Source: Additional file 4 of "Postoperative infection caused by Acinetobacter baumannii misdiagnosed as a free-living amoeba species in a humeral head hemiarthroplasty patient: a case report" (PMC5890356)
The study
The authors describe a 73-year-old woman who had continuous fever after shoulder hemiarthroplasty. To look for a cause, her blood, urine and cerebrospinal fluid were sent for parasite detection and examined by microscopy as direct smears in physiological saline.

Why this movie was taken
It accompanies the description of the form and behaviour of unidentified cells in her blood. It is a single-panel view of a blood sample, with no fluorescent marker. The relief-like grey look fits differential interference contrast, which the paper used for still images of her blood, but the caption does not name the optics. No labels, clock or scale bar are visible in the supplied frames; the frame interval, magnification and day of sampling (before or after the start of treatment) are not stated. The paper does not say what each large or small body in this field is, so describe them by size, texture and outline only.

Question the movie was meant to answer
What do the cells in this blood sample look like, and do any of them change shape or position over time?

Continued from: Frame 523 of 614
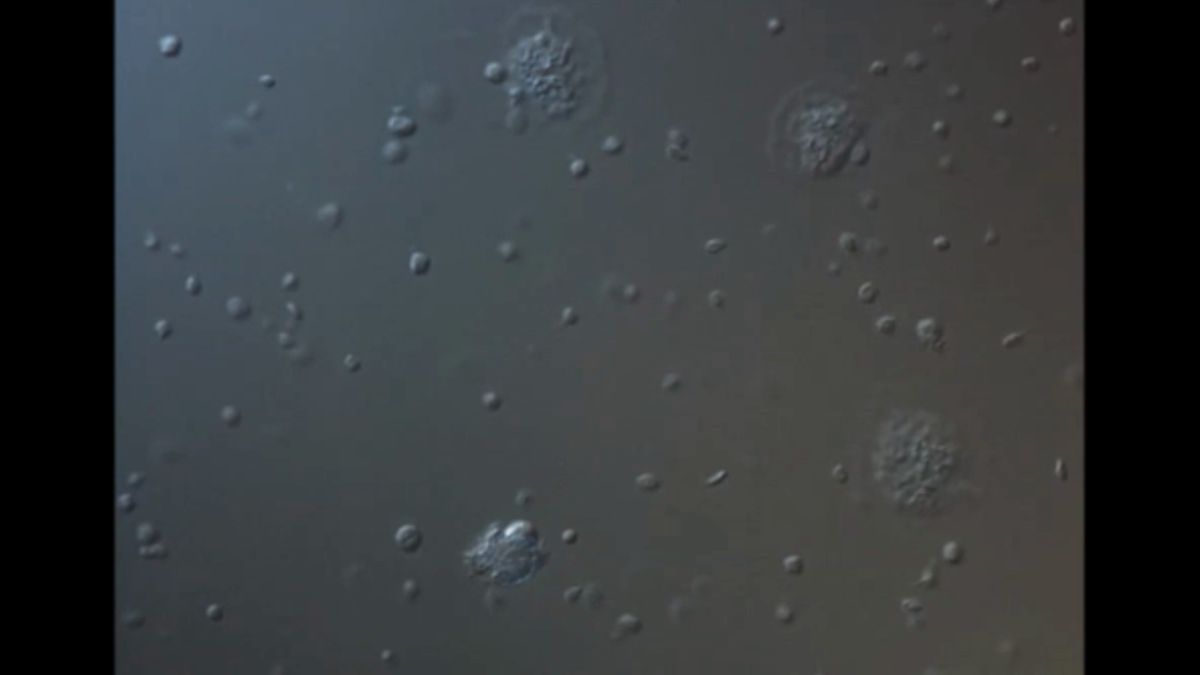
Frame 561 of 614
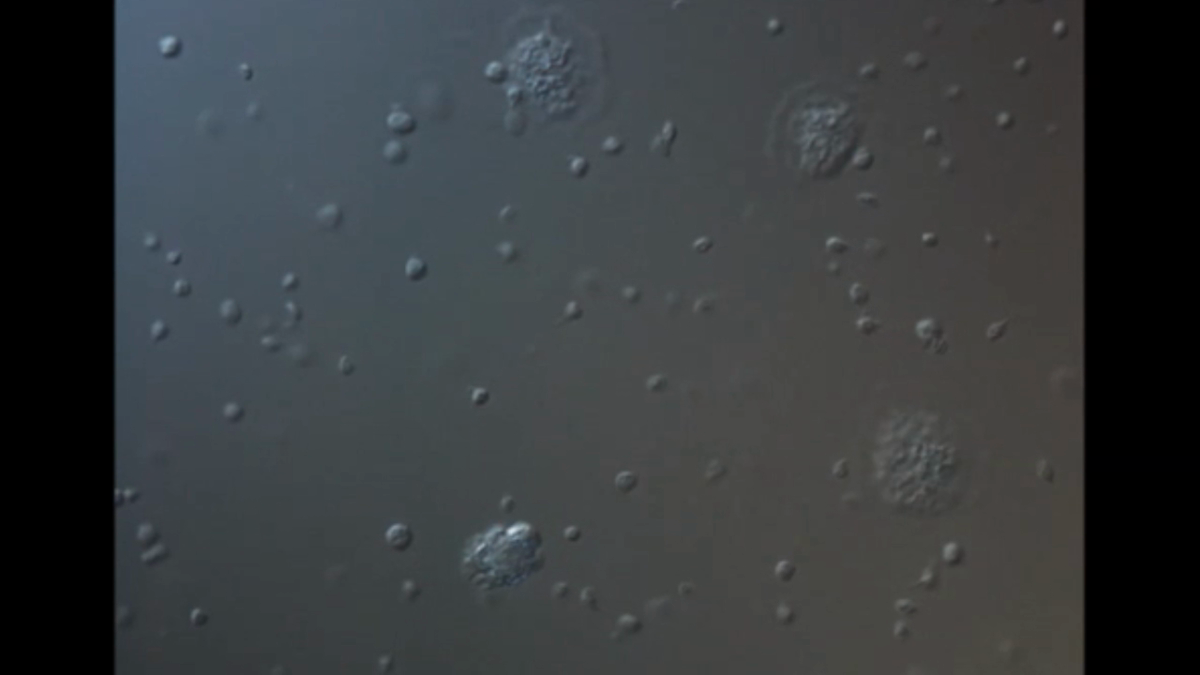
The compact cell is probably absorbing its side lobe into the main body, with granular cytoplasm filling the space between them. The lobe's ragged, pointed outline gradually broadens into a blunt, coarse-granular margin, its lower side fills out, and the notch beside the bright cap becomes shallower, leaving a rounder cell. The broad bodies' granules and fringes change little meanwhile, so focus explains less of this than in most earlier intervals. Granules flowing into a protrusion, followed by cortical contraction, could produce this sequence, as in leukocytes or amoebae; blebbing, swelling or a slight roll is still possible. The cap keeps its place but looks narrower, and the point on the opposite flank is now only a low, blunt shoulder.

The cell barely relocates while the small body above it drifts past toward the lobe side, again suggesting partial attachment; the reshaping has not become crawling. Two thin or oval small bodies turn rounder as they drift, as tipping discs would, and a tailed one shows no clear beat.

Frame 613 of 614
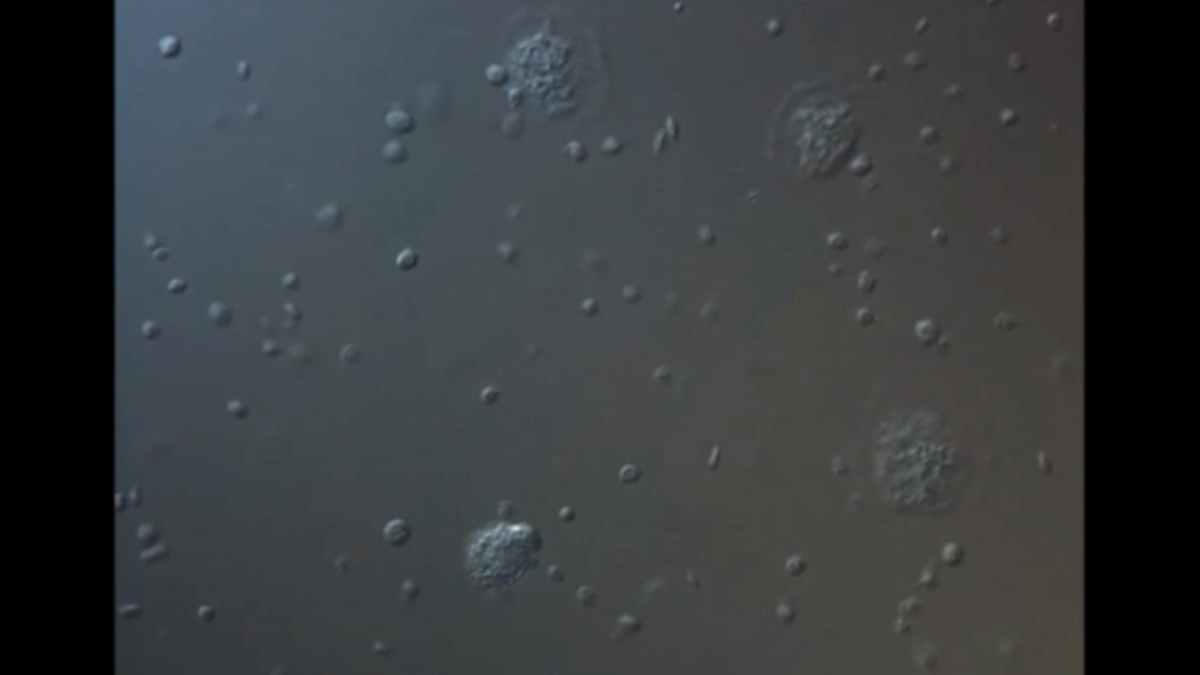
The compact cell is rounding its side lobe off, with granules filling its outline more evenly, rather than withdrawing the lobe. The ragged points smooth away, but the lobe's outer edge draws back by less than a tenth of the cell's width, so most of what it gained remains and the cell ends broader than it began. The notch beside the cap fills and the bright cap flattens into a narrow edge. A contracting actin cortex could smooth the margin while granular cytoplasm spreads beneath it, though a slight roll or small focus change could also flatten the cap and soften the coarse granules. The broad bodies change little in sharpness, so refocusing alone is a weaker explanation.

The cell's centre hardly moves while small bodies beside it drift past, again suggesting partial attachment. The small body above now nearly touches the rounded top, with no uptake.

Several small bodies show clearer dimples, and one tips from a faint disc to a thin rod, as passive discs would. Most are too small beside the compact cell to be red cells if that cell is of white-cell size; platelets, also discs, fit that scale better. An irregular body resolves into two thin profiles, so some tail-like shapes may be neighbouring edge-on discs.

Overall, the movie supports slow, probably active reshaping of one weakly held cell, which has also shifted by more than half its width, but neither crawling nor its identity as parasite or leukocyte.

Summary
The wet mount behaves as a mixed population: small bodies that mostly move passively, three broad granular bodies that stay put, and one compact granular cell that changes outline. Times are frame numbers only. Until about frame 189, focus travel explains much of the apparent change. The compact cell then shows a smooth cap (267), a cap with a ragged flank (429), granules filling a side lobe (479–561) and a broader, evenly granular form (613). The lobe's edge advances by about a third of the cell's starting width between 429 and 561, while the cap hardly moves; little is drawn back afterwards. A contractile actin cortex pushing out clear, then granular, cytoplasm would explain this, though a roll, blebbing or swelling could contribute.

The compact cell is weakly held rather than fixed. It shares some sideways wobble with suspended bodies, yet shifts by over half its width along the other axis, mostly by frame 267 and fastest near 131–145. Several suspended bodies drift the opposite way, while settled bodies stay. Local flow, rolling or slow crawling remain possible. Small bodies tip between disc and rod profiles; their size beside the compact cell suits platelets better than red cells if that cell is of white-cell size.

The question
Partly. The movie clearly shows one compact, coarsely granular cell with changing outlines, three broad granular bodies with pale margins (frames 119, 397, 613), and many small rounded, dimpled or rod-like bodies. Frames 267, 429 and 613 show the compact cell's different forms. Frames 479–613 best support real reshaping, because the broad bodies' focus changes least late on. Its position also changes, but no sustained leading pseudopod links that shift to crawling. One broad body remodels its thin margin: a lobed edge (189–240) becomes a smooth arc (387) that later extends further round (505–613), at similar sharpness. The broad bodies do not relocate, and the small ones' movements need no self-propulsion. No engulfment is visible, and the movie cannot identify any cell as parasite or leukocyte.

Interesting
1. The compact cell keeps a smooth cap apart from its granules (267, 429). This could be actin-rich clear cytoplasm, a bleb or a fold. I am moderately sure the structure is real, unsure of its nature. Fixed-focus z-stacks with membrane, actin and nuclear dyes would test it.

2. The compact cell ends broader and more evenly granular (613), closer to the broad bodies' centres, and one broad body still remodels a thin margin. They might be stages of one cell type, settling and spreading on glass, or degenerating. Confidence is low, since no full transition is seen. Longer recordings with viability dye, then leukocyte-marker staining and parasite-specific PCR on picked cells, would test it.

3. Most small bodies are about a quarter of the compact cell's width, and one carries a thin tail with no visible beat (267–429). Platelets in normal saline are discs of about 2.5–3 µm that activate and grow filopodia (PMC11983373), so a tail need not be a flagellum. Confidence is moderate without a scale bar; a calibrated image and a platelet marker such as CD41 would settle it.

4. The compact cell shifts against several drifting bodies, mostly by frame 267. This could be slow traction or uneven flow. I am fairly sure of the shift, but not of self-propulsion. A sealed chamber with tracer beads, timed imaging at 37 °C and an actin inhibitor would help separate them.

